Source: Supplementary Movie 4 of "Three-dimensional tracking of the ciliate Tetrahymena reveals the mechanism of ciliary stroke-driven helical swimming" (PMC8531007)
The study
The authors feed fluorescent microbeads to Tetrahymena and follow them in three dimensions with a prism-based tracking microscope (tPOT), to measure the paths of freely swimming cells and how the cell body turns, with and without a calcium stimulus.

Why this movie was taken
It is one of the examples of stimulated cells. T. thermophila (strain SB 255) is permeabilised with a low dose of Triton X detergent in buffer containing 100 µM CaCl2, so that Ca2+ can enter the cell; such cells were observed within 30 s of adding this buffer. Greyscale, single panel: only one of the two half-images split by the prism is shown. The red circle was added by the authors and marks the cell to follow; other cells are also in the field. No clock is printed. Frames 11 ms apart, about 12 s in all, played at actual speed. Field 689 µm high and 466 µm wide; scale bar 200 µm.

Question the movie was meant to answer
How does the circled cell move after the calcium stimulus, in which direction relative to its own body, along what kind of path, and does this change over time?

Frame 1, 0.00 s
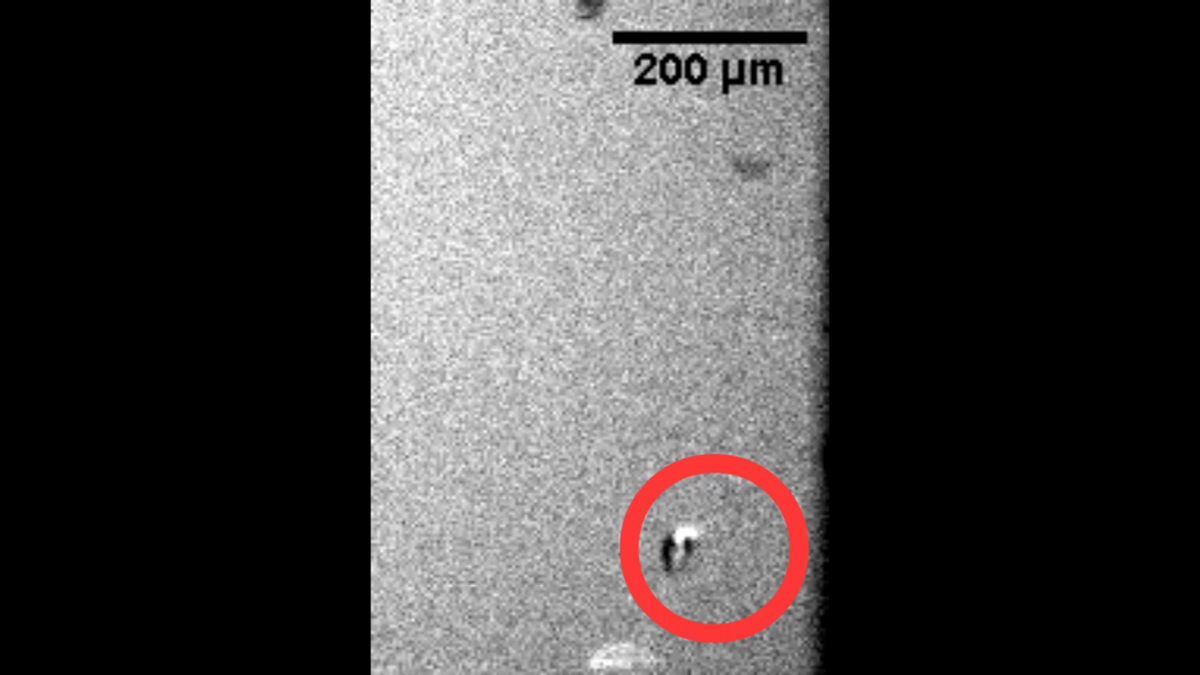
Each Tetrahymena is a single pear-shaped cell, about 50 µm long, driven by hundreds of cilia in lengthwise rows, with its mouth near the front. Normally the cilia's power strokes push water mainly backward but slightly obliquely, so the cell swims forward while rolling about its long axis, along a helix (PMC12517402). In ciliates, a depolarising stimulus opens Ca2+ channels in the ciliary membrane; the rise in Ca2+ inside the cilia redirects the dynein-driven power stroke toward the front, and the cell backs up. Here mild detergent is meant to let Ca2+ leak in directly, bypassing those channels. The test is whether the cell reverses, what path results, and whether it recovers, perhaps as it pumps Ca2+ out or as its membrane or energy supply fails.

The circled cell was already exposed to Ca2+ before filming, so we have no resting baseline. It is apparently intact, roughly 50 to 55 µm long in projection, with dark flanks and one very bright end, probably refraction at its surface, though ingested beads could contribute. That asymmetry may help us follow its orientation, but I cannot yet say which end is the mouth. Blurred shapes nearby are probably cells at other depths, or fixed specks. One frame cannot show swimming direction or ciliary beating.

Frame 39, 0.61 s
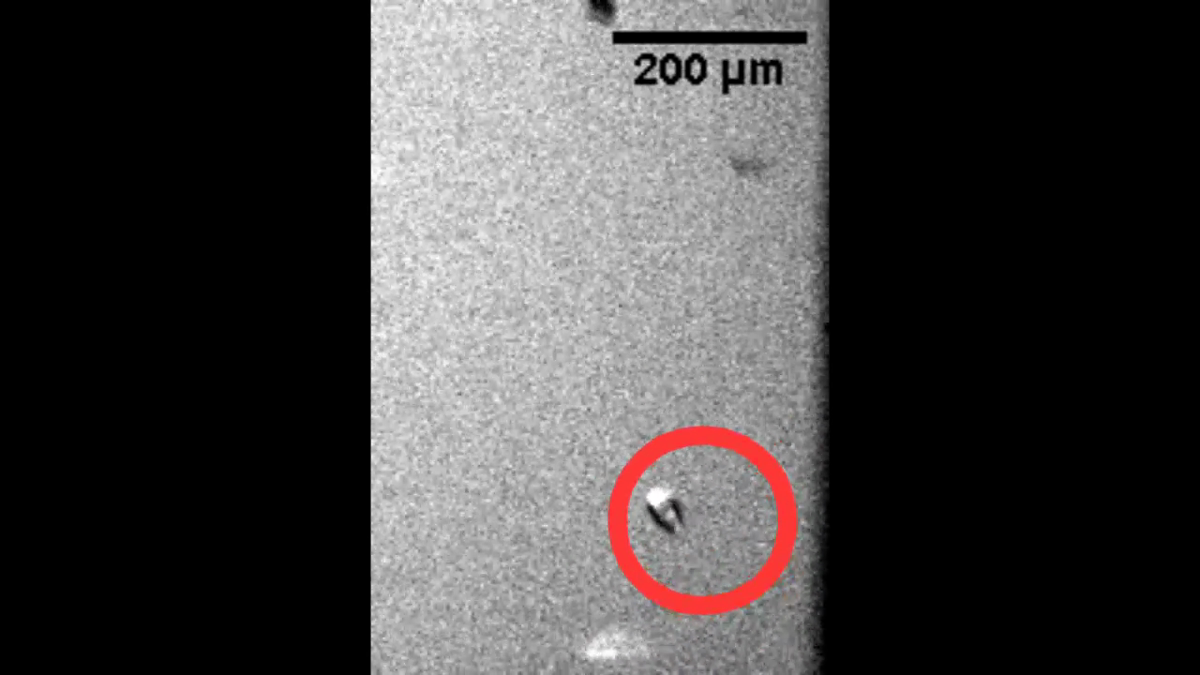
The circled cell is swimming actively but making little headway, because much of its ciliary thrust goes into swinging the body around. Its axis tilts one way, then the other, and returns to a similar orientation about every 0.4 s. The projected body shortens at 0.10 and 0.51 s and lengthens around 0.30 s, so the axis also tips in depth, as expected if it sweeps out a cone around the line of travel. Over one such cycle it advances only about 28 µm, less than a body length, or roughly 70 µm/s in projection. Unstimulated Tetrahymena swim at about 400 µm/s (PMC12517402). A blurred body beyond its trailing end drifts roughly the same way at about 18 µm/s, so slow flow may supply up to a quarter of this advance, but not the gyration or the rest of the travel.

The bright end leads throughout. If it is the rear, the cell is backing up, as Ca2+-redirected power strokes would predict; the mouth is not resolved, so reversal remains unproven. Oblique or uneven beating around the body could produce the wobble.

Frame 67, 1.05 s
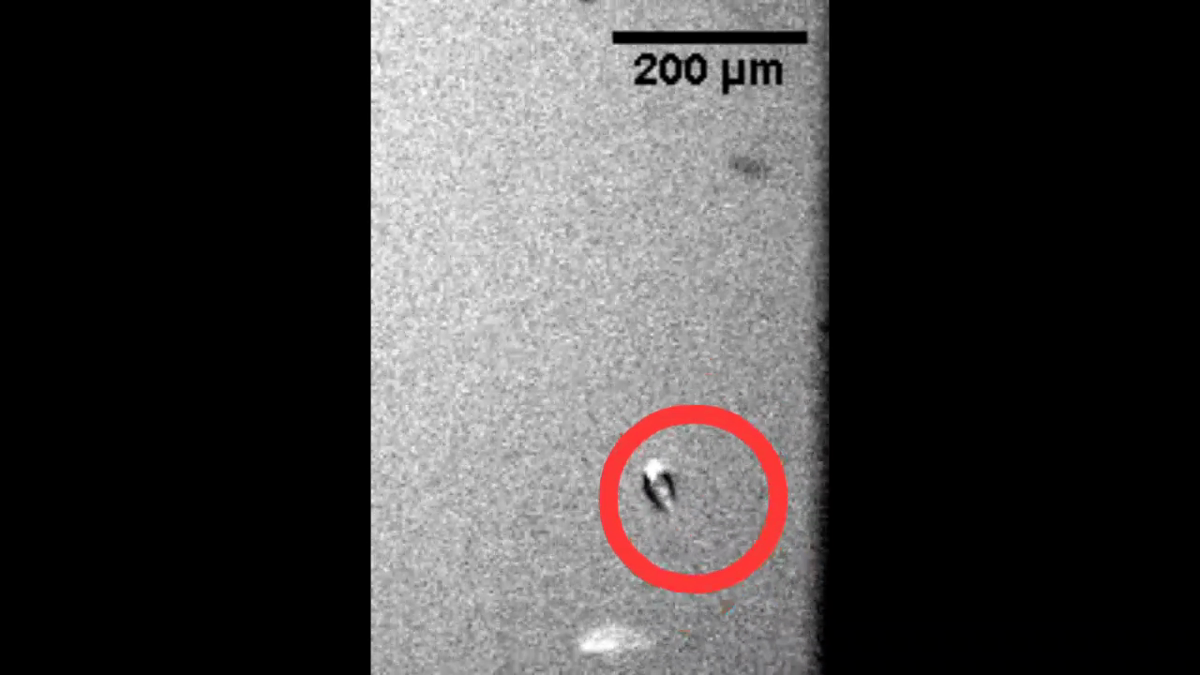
The cell repeats the same slow, gyrating swim, so its altered ciliary beat is holding steady rather than recovering. It completes another swing in about 0.4 s and advances roughly 27 µm, bright end first. The sweep has a consistent order: the body swings one way while it looks long (0.61 to 0.75 s), then back while foreshortened (around 0.91 s). That fits one-way precession around a cone better than side-to-side rocking. Shortening just once per turn suggests the cone's axis is itself tilted in depth, so the roughly 60 µm/s seen here underestimates true speed.

The dark flanks converge toward the trailing end. Tetrahymena is usually narrower at the front, so this weakly favours the mouth trailing and the cell backing up, though refraction may distort the outline. Probably Ca2+ has redirected power strokes without cancelling their sideways component, leaving strong turning but little thrust. The blurred lower body drifts steadily the same way, but at less than a third of this cell's rate. The dark upper object does not move at all and may be stuck, so it cannot report flow.

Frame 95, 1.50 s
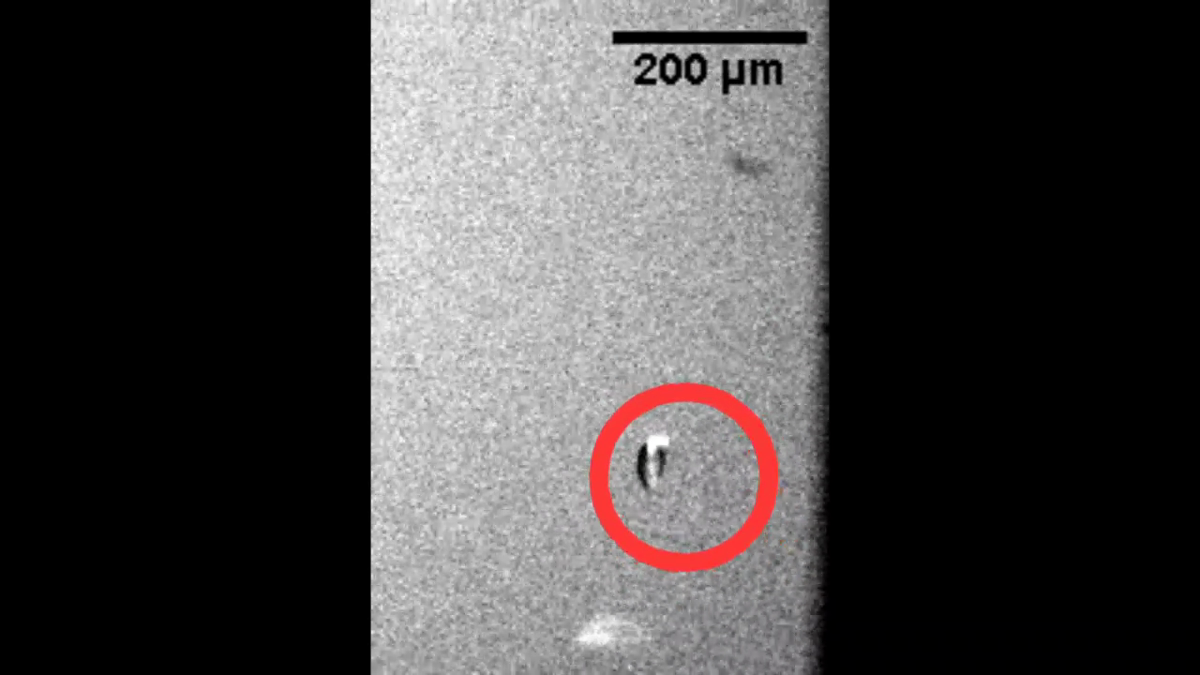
The cell is turning about its own middle as it creeps forward, so its uneven ciliary beat mainly produces torque and pushes the body little to the side. As the axis swings from leaning one way (1.13 to 1.20 s), through foreshortening (1.28 s), to a steep opposite lean (1.36 s), and then back upright while long, the two ends move sideways by similar amounts, roughly 20 µm, in opposite directions. The cell's centre therefore follows a nearly straight projected path, advancing about 25 µm in 0.45 s.

The bright end still leads, and its off-centre cap looks alike at 1.13 and 1.50 s, about one turn apart. That would fit a body that rolls once per gyration, as steadily beating cilia on a rigid cell would produce, although tilt-dependent refraction could look the same. A probable cause is that redirected strokes differ between the cell's sides or ends, for example around the oral apparatus.

The unchanged turning rate and speed show no recovery yet. One neighbour shifts only slightly and another stays put.

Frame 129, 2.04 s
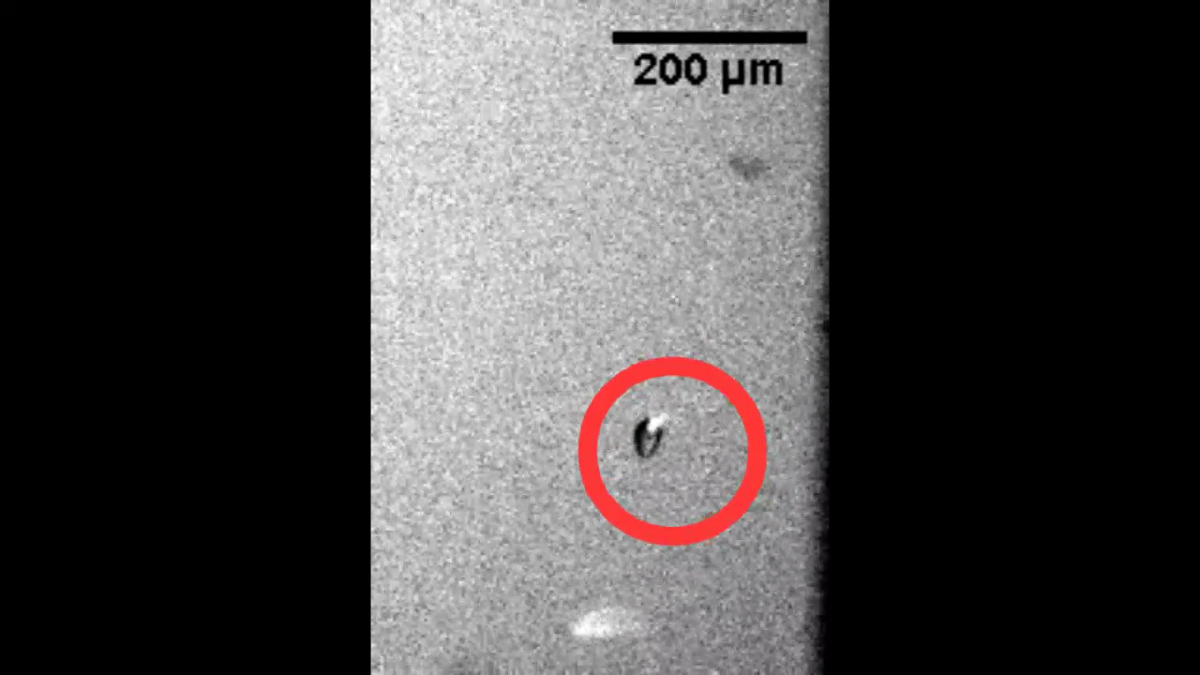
The cell completes another turn at the same rate, so its cilia still deliver a steady turning torque about two seconds into the record. Foreshortening (1.68 s) and the steep lean (1.77 s) both recur about 0.4 s after the last cycle. The axis flips across in less than 0.2 s through the foreshortened pose but takes over 0.25 s to swing back while long. Steady precession around a cone tilted in depth would look like this, without any change in beat within each turn.

The cell advances about 27 µm in 0.54 s, bright end first, or roughly 50 µm/s against 60 to 70 earlier. Thrust may be fading slightly, but a path tilting in depth, or measurement error, could explain this. The lower neighbour shifts perhaps 8 µm the same way while the upper one barely moves, so some local drift is possible.

The trailing end looks tapered in some poses but rounded at 2.04 s, weakening my earlier shape-based argument for backing up.

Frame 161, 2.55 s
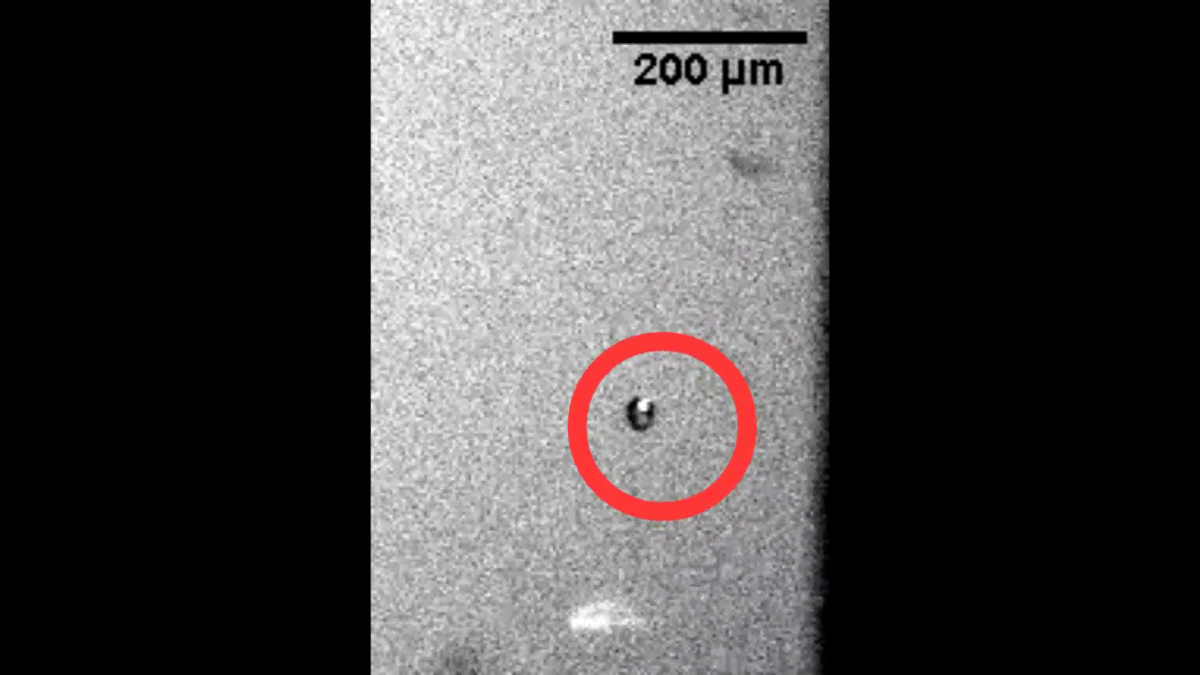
The cell keeps gyrating and creeping bright end first, but each turn now takes slightly longer, so its altered beat may be starting to change. The foreshortened pose of about 2.14 s returns at about 2.59 s, and successive strong leans are 0.45 to 0.48 s apart, against 0.38 to 0.41 s in the first 1.5 s. The cell advances roughly 23 µm in 0.5 s, or just under 50 µm/s, the same as in the last interval. The lower blurred body drifts about 8 to 9 µm the same way, so part of this advance may be flow.

The body shortens in projection from about 56 to under 40 µm. As the cell is itself some 30 µm wide, such a short view means its axis tips by at least 45° out of the image plane, perhaps 60 to 70°. Such a wide swing probably reflects a strong sideways imbalance in the cilia's thrust, with little net push along the path.

The trailing end tapers in the long views (2.22 to 2.30 s) and rounds up when foreshortened, so viewing angle explains at least part of its changing outline. Backing up remains plausible, but the mouth is still unresolved.

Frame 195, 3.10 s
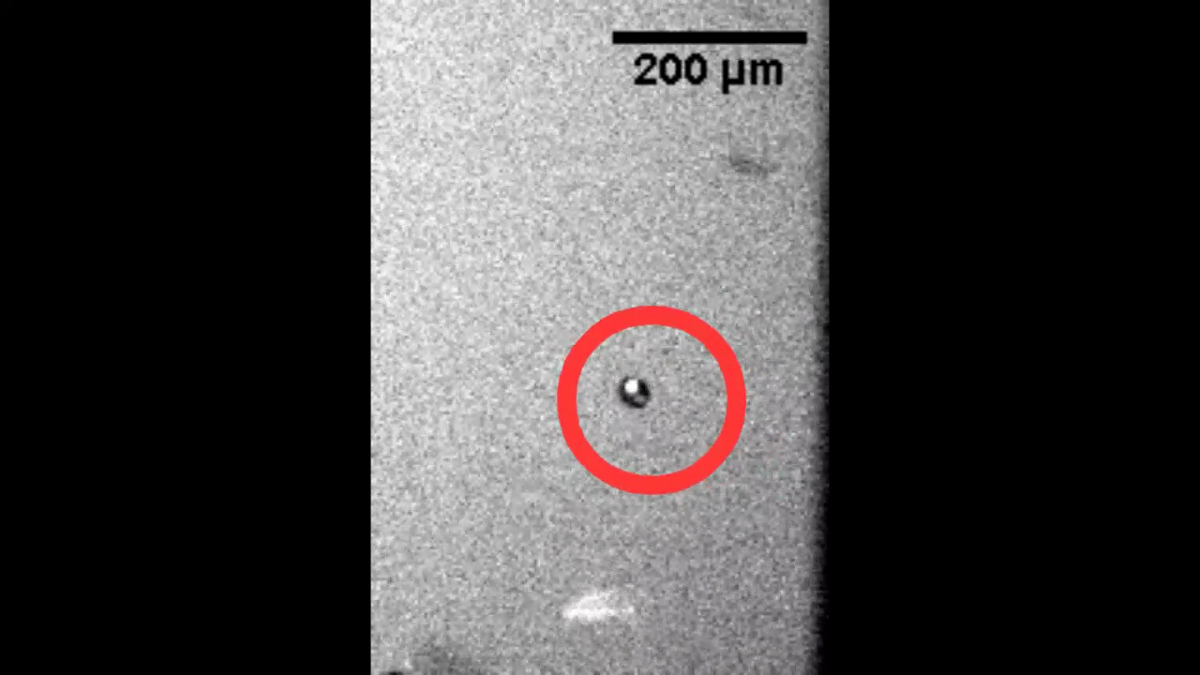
The cell's turning and its forward progress are both fading slightly, so its overall ciliary drive or stroke direction seems to be shifting. Its axis goes through the same order again: leaning one way while lengthening (2.65 to 2.73 s), upright and about 54 µm long (2.82 s), leaning the other way (2.92 to 3.00 s), then foreshortened. The turn now takes about 0.5 s, against 0.4 s at the start.

Bright end first, the cell advances about 23 µm in 0.55 s, or 42 µm/s, where the early cycles gave 60 to 70 µm/s. Advance per turn has changed less than either rate alone, so thrust and torque are weakening together. Ca2+ may be shifting the stroke angle, or ATP may be leaking through the detergent-treated membrane; neither is seen here. A path tipping in depth would also lower projected speed, though not the turning rate.

At 3.10 s the body looks almost round, so it is seen closer to end-on. The lower blurred body shifts roughly 10 µm the same way, so drift may contribute. The mouth is still unresolved, leaving reversal unproven.

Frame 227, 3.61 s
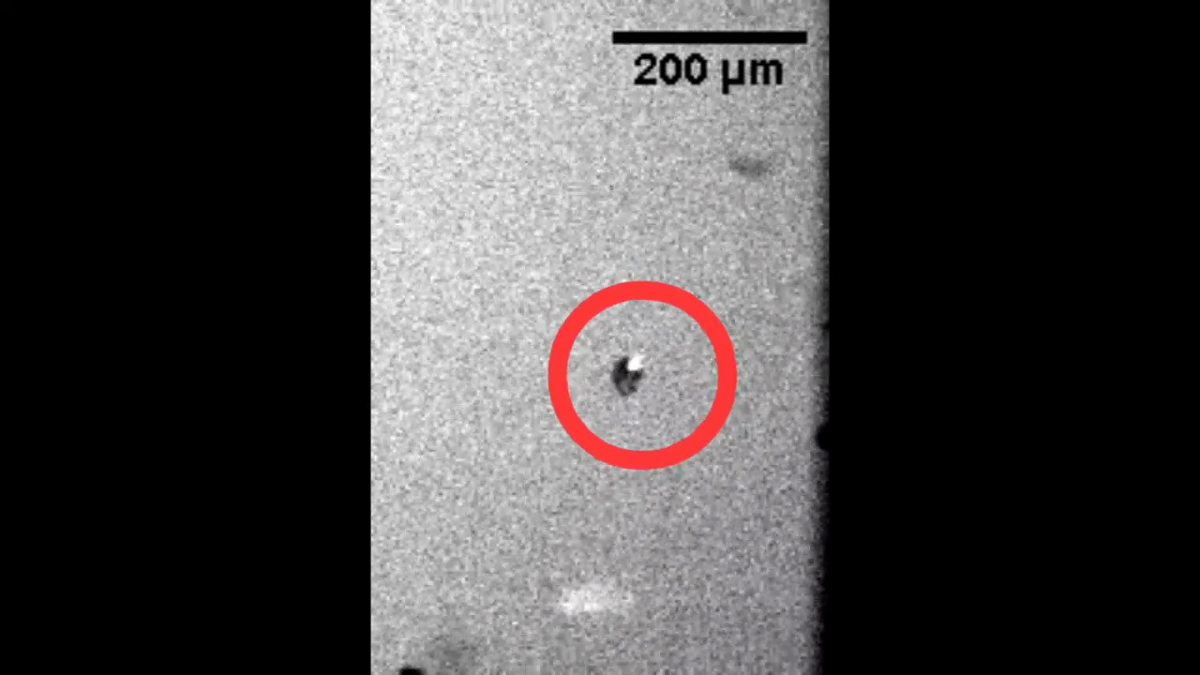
The cell's turning keeps slowing along with its advance, which suggests that overall ciliary drive is fading. It goes from almost end-on (3.10 s) to a steep lean (3.18 s), comes upright (3.35 s), leans the other way (3.43 to 3.53 s), then shortens again (3.61 s) without quite regaining the end-on pose. Successive leans to the same side are now about 0.6 s apart, against 0.40 s early on.

The cell advances only about 20 µm, bright end first, or 40 µm/s at most, and less by the end. The lower blurred body shifts about 8 µm the same way, so true propulsion may be weaker still. ATP loss or Ca2+ inhibition of beating could weaken both torque and thrust. A stroke angle swinging gradually back through the sideways direction would also cut the backing thrust, but should spare the torque. No return to fast swimming appears, and reversal remains unproven.

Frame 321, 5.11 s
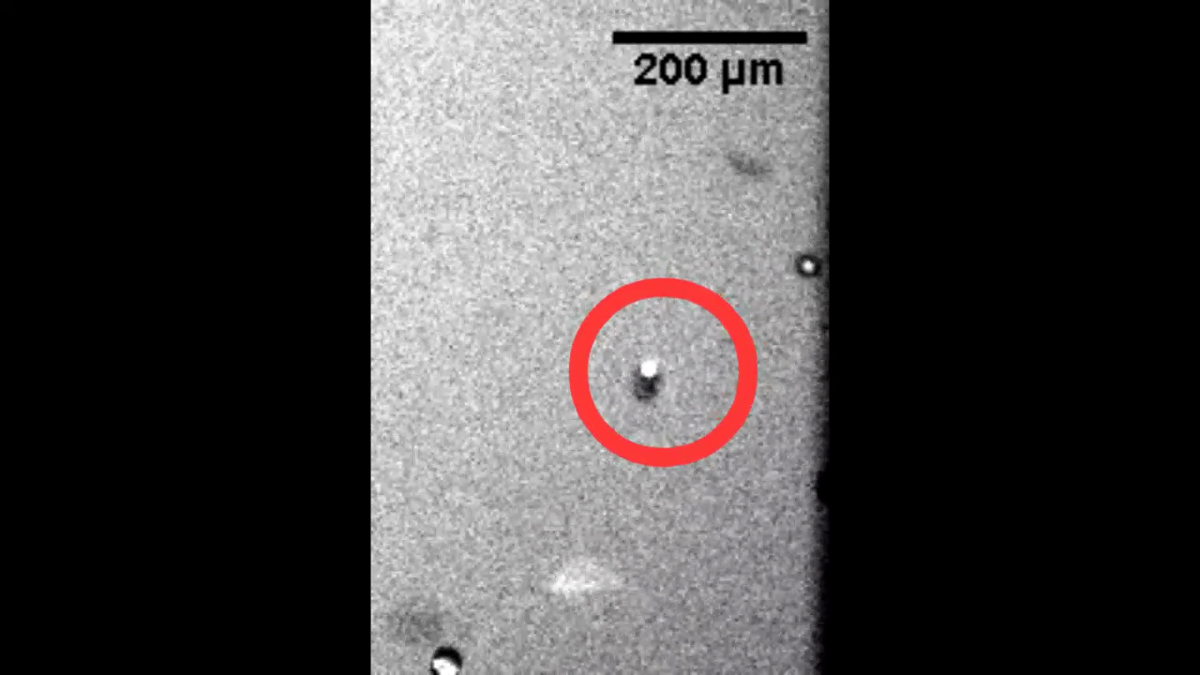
The circled cell stops advancing bright end first and begins to swim dark end first, so its cilia are no longer merely losing drive: the direction of their thrust along the body has reversed. It creeps about 9 µm in the old direction by 4.10 s and has almost no net motion along its axis by about 4.3 s. Between 4.4 and 4.7 s the body swings some 120° through a short, nearly end-on pose. The dark end then leads the travel at about 40 to 60 µm/s, and by 5.11 s the path curves as the axis swings back. At 4.10 and 5.11 s the body looks similarly upright, which hides this excursion. The lower blurred body keeps drifting the other way, so flow cannot explain the reversal.

If the bright end is the rear, this is the start of renewed forward swimming, perhaps as ciliary Ca2+ falls; if it is the front, a reversal is only now beginning. My 3.61 s reading of failing drive therefore probably caught the approach to this switch.

The body still gyrates, but each turn has lengthened to 0.8 to 0.9 s, so turning has slowed steadily through the switch rather than jumping.

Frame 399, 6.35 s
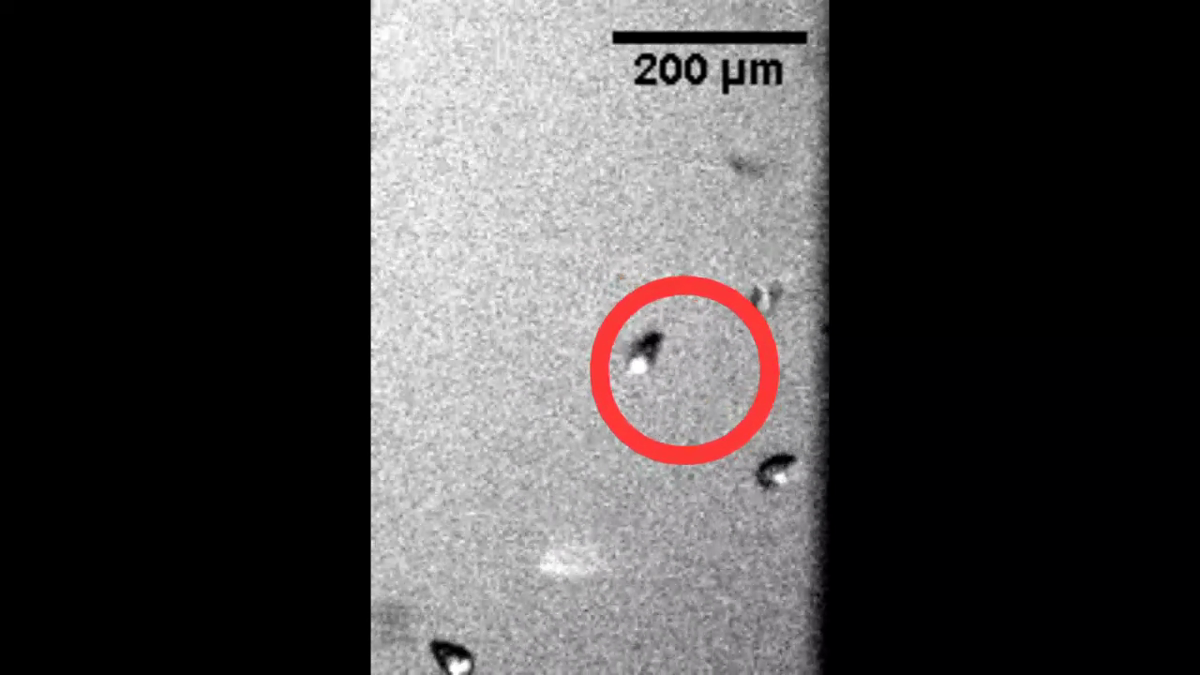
The cell is now swimming dark end first along a curved path, so its cilia have changed the direction of thrust and are not simply running down. Between 5.11 and 5.94 s the body swings through about half a turn, and its travel bends with it, the dark end pointing roughly along the path at each step. It looks shorter at 5.73 to 5.94 s, so the turn probably passes through depth. It then lengthens and speeds up, from about 40 to 70 µm/s during the turn to over 100 µm/s by 6.35 s, still well short of typical free swimming.

The leading dark end looks tapered at 6.14 and 6.35 s, which favours it as the front. The early bright-end-first creep was then probably backing up, and this is recovery of forward swimming, perhaps as ciliary Ca2+ falls; the mouth is still unresolved. The tight curve suggests thrust remains uneven around the body. Regained speed makes my 3.61 s suggestion of ATP loss unlikely. Neighbours move in different directions, so flow cannot explain the turn.

